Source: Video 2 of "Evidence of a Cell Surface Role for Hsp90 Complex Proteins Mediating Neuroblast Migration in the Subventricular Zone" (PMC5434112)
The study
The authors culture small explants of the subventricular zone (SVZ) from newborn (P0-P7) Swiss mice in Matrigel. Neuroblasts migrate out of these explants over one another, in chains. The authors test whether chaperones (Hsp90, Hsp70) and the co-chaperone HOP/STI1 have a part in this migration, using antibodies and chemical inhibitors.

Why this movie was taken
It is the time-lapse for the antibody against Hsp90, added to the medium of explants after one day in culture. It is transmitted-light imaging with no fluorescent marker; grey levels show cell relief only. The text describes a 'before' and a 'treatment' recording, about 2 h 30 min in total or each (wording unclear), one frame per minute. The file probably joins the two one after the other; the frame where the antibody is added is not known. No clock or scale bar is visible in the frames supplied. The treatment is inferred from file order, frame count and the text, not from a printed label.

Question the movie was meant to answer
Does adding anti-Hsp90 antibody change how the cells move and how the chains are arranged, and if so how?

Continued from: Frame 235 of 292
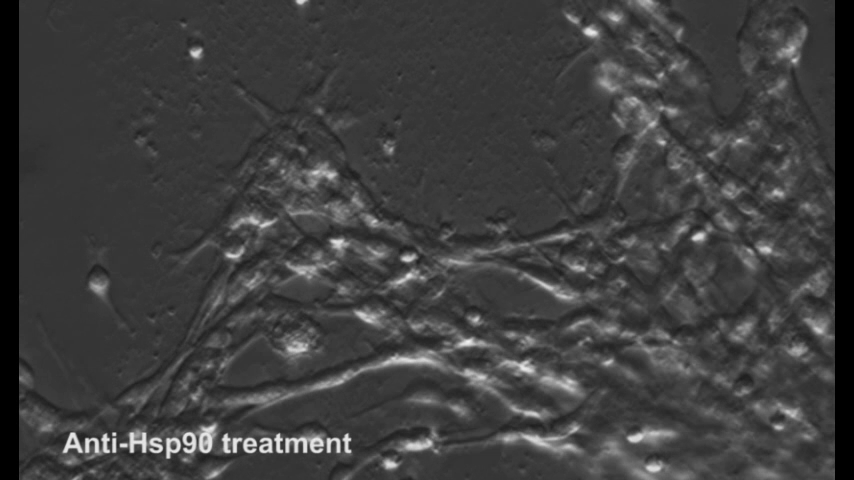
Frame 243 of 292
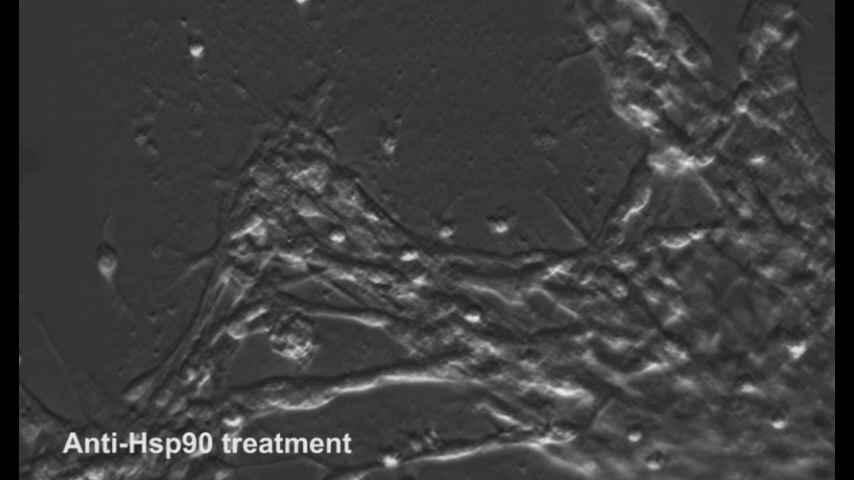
Under anti-Hsp90, neuroblasts at the base of the outlying chain draw together into a compact node, so cells still concentrate and grip while space opens around them. Over about eight minutes the broad slope there clears into an opening beneath the node, and somata string out along a narrower leg that meets the upper rim at a sharp corner. The rim's taut fork is lost early and replaced by a slim single edge. Strands below it become wavy, suggesting local slack, so tension is uneven.

Beneath the arch, cells thin into straight cords and the gap holding the granular cell widens. The curved strand above the lower strand mostly disappears late, although a focus shift could contribute.

At the apex, the longest processes shorten without somata advancing. The isolated cell reverses: within a few minutes its soma moves away from its former leading process, toward one on the opposite side. It reversed before treatment too, so this alone is not an antibody effect. The granular cell remains undivided.

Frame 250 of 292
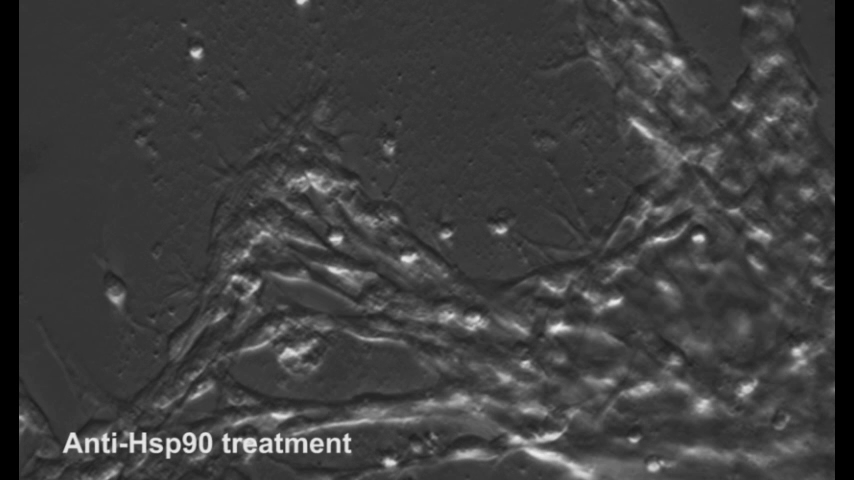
Under anti-Hsp90, the neuroblasts dissolve the compact node I described almost as soon as it formed, so it was a brief gathering rather than a stable cluster. Within about four minutes its somata spread along the leg, which broadens as cells close the opening beneath it. The upper rim's cord, straight at first, sinks into the mesh by one to two soma widths and becomes a deep, sharp-cornered notch, leaving fine processes and stationary round bodies in the Matrigel above. Cells probably zip into neighbouring strands while some processes still hold the gel; strands across the arch shift inward together, which suggests shared pulling as well as local sorting.

Beneath the arch, the lower strand moves away from the rim, enlarging the granular cell's gap into a smooth-edged lens and narrowing the space on its other side. A smaller slit opens above this gap, so loosening and bundling occur side by side.

The isolated cell does not sustain its reversal. From about frame 244 its soma resumes its earlier course, covers nearly two soma widths in four minutes, then turns toward the arch behind a new process. At the apex, fine processes persist without somata advancing. The granular cell becomes irregular but does not divide. Traffic remains brisk, much as before treatment.

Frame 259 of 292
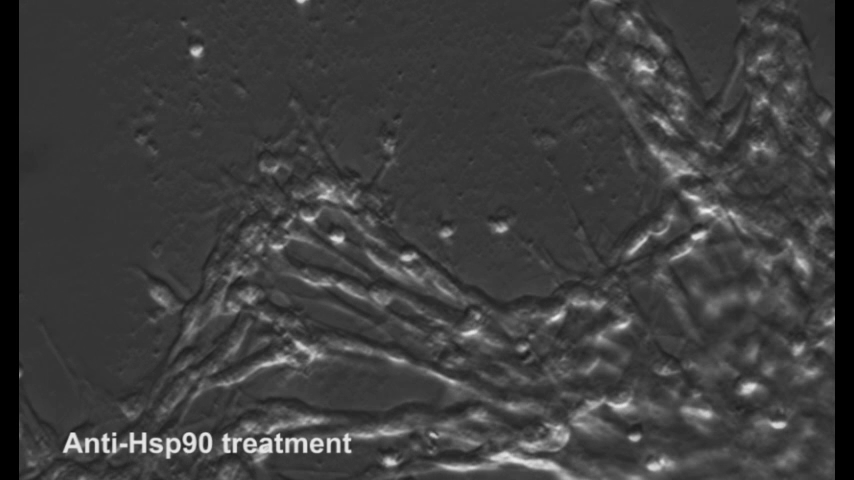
Under anti-Hsp90, the isolated neuroblast reaches the arch, so a solitary cell can still find its way back to the network. Its process points to the arch's foot first; the soma lags for several minutes, then slides up to the arch's flank in the last three or so, trailing a thin process. This again fits nuclear advance after probing.

Within the arch, cells align into several straight cords with slits between them, resembling the earlier mesh but more ordered. That suggests bundling along each cord with looser contact between cords; tension is likely but unmeasured. The inner rim descends toward the lower strand, narrowing the lens, and the granular cell flattens and disappears into a junction of cords. It may have joined them or been covered; division is not visible.

At the apex, somata move out among the fine processes after their stall, and one process reaches a stationary round cell. The leg resolves into two cords as space reopens beneath it, so its broadening was brief too. Movement clearly has not stopped.

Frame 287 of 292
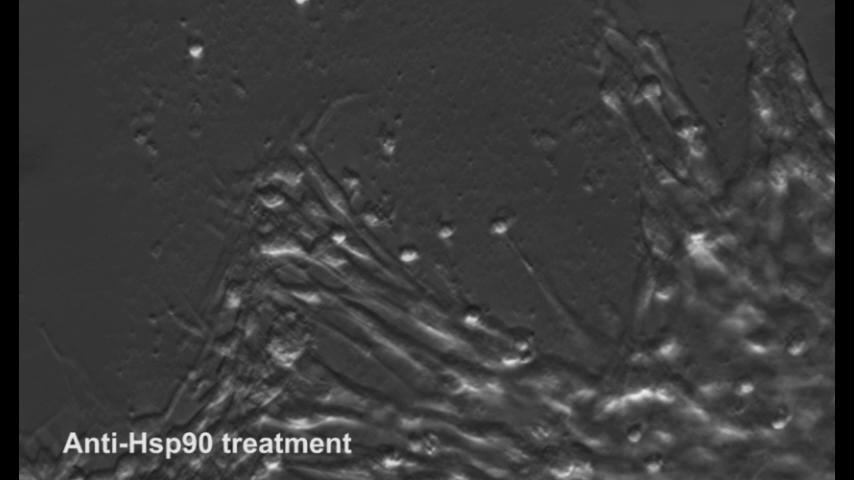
Under anti-Hsp90, the neuroblasts draw the network closer to the dense mass while still aligning into chains. Within about 10 minutes the leg's two cords merge into the mass's flank as cells fill the space beneath them. The arch's upper rim, already receding, draws in further and uncovers more stationary round cells, which shows it is the chain cells that moved. Strands within the arch move inward together, so this looks like retraction of the whole network, by shared contraction or by cells crawling back. The outlying chain first stays packed, then thins late into separate strands, perhaps as somata leave it.

Beneath the arch, cells close most of the lens and stretch into near-parallel cords, consistent with bundling under tension. The isolated neuroblast becomes indistinguishable from the arch's flank. A granular rounded cell stands out again at the cord junction, so it was probably covered rather than incorporated.

At the apex, cells elongate and a long, curved process probes outward late. A straight process linking a stationary round cell to the leg's base persists without moving it. Motility and probing continue; whether this retreat reflects the antibody cannot be decided without a control antibody.

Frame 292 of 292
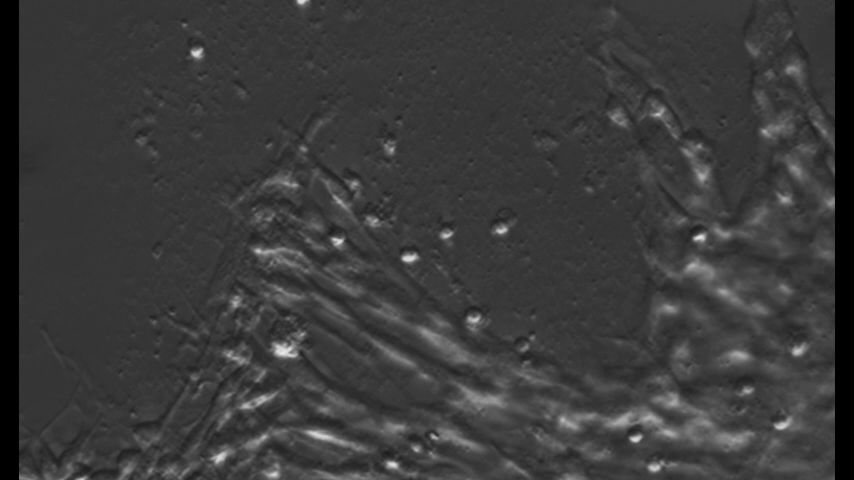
Under anti-Hsp90, the neuroblasts are still releasing contacts and withdrawing processes in these last five minutes or so. The straight process to the stationary round cell lets go and shortens toward the leg's base, leaving that cell in place. It probably belonged to a cell in the mass that was probing an inert one. At the apex, the long curved process also shortens to a blunt stub with finer side processes, and no soma follows it.

Cells along the arch's upper rim keep receding and leave a straighter edge, with parallel cords and a narrow lens below. In the outlying chain, somata separate around a widening slit as its tip thins. Cells at its base move off a fixed round body, so that body was uncovered rather than newly rounded. The granular cell remains undivided.

Motility thus lasts to the end of the recording. The inward retreat, under way since about frame 200, is the clearest difference from the untreated period, when single cells and groups turned back but the arch as a whole held its place. It might reflect altered directional persistence, contraction or ageing of the culture, so it needs single-cell tracks and a control antibody.

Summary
SVZ neuroblasts migrate over one another, gripping neighbours and Matrigel, then releasing. Somata repeatedly followed thin processes, consistent with probing then nuclear advance by microtubules and actomyosin. At the stated one frame per minute, the file holds about 2 h 24 min before antibody and nearly 2 h 30 min after it, with a field shift and probably an unrecorded gap between.

Before antibody, a packed arch kept rebuilding its links but held its place. Cells bridged open Matrigel by frame 75, forked that bridge by 117 and folded it back by about 143. Under anti-Hsp90, cells still built loops and bridges (144-178). The arch then loosened into a mesh (about 175-187), and strands zipped into fewer cords (201-235). From about frame 200 the arch also drew inward: by 250 its upper rim had receded by some five to six soma widths past round bodies that did not move, and it was still receding at 292. A compact node formed and dispersed within minutes (243-250), and a solitary cell reached the arch (259). Contacts remained reversible throughout.

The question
The movie answers this partly. After antibody the chain arrangement changes: the compact arch of frames 1 and 117 becomes an open mesh by 187-201, then thinner, near-parallel cords that retreat toward the dense mass. Local movement does not stop. Mean apparent speed within the cell-covered area stays near its untreated level until about 235 and is clearly lower only after 260, when focus also worsens. What changes is its direction: before antibody, movements along the inward retreat largely cancel, whereas after about 200 they add up to steady inward drift. Somata still advance along processes (211-229), but the apex sends no further group far into the Matrigel.

This follows treatment, but causation is not shown. There is one field, no control antibody and an ageing culture. In the study's anti-STI1 recording, chains also drifted toward the explant before antibody (its frames 1-60), so group retreat is not specific. There, apparent speed roughly halved after the antibody and partly recovered under the label 'Reversion'; no such early slowing appears here. Another antibody to surface Hsp90 reportedly inhibits cell migration in the developing nervous system and affects lamellipodia [PMC3164667], so an effect is plausible. Antibody penetration and target binding are untested here.

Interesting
First, several small round bodies hold position in frames 201, 235 and 292 while chains slide off them, and a large granular body stays nearly fixed, apparently since frame 1 after allowing for the field shift. They may be dead cells or, for the granular one, a microglial cell; ameboid microglia accompany neuroblasts in the newborn migratory stream [PMC9910579]. Their immobility is clear; their identity is a guess. Viability dyes, annexin V, Iba1 and doublecortin would test it.

Second, a solitary cell slipped back twice under antibody (174-180 and 236-243), resumed its course each time and joined the arch by 259. This could mean attraction to the explant or chance. Movement is clear, but one cell cannot separate these. Tracking many isolated cells at different distances, with and without antibody, would.

Third, strands repeatedly zip into straight cords with curved gap edges (211, 235), ending near-parallel while the arch moves inward as a whole. Adhesion plus actomyosin tension could sort the chains and pull the rim back. I am sure of the retreat and fairly sure of the bundling, less of the force. Laser cutting, blebbistatin and adhesion-blocking antibodies, with membrane-labelled three-dimensional imaging, would test this.

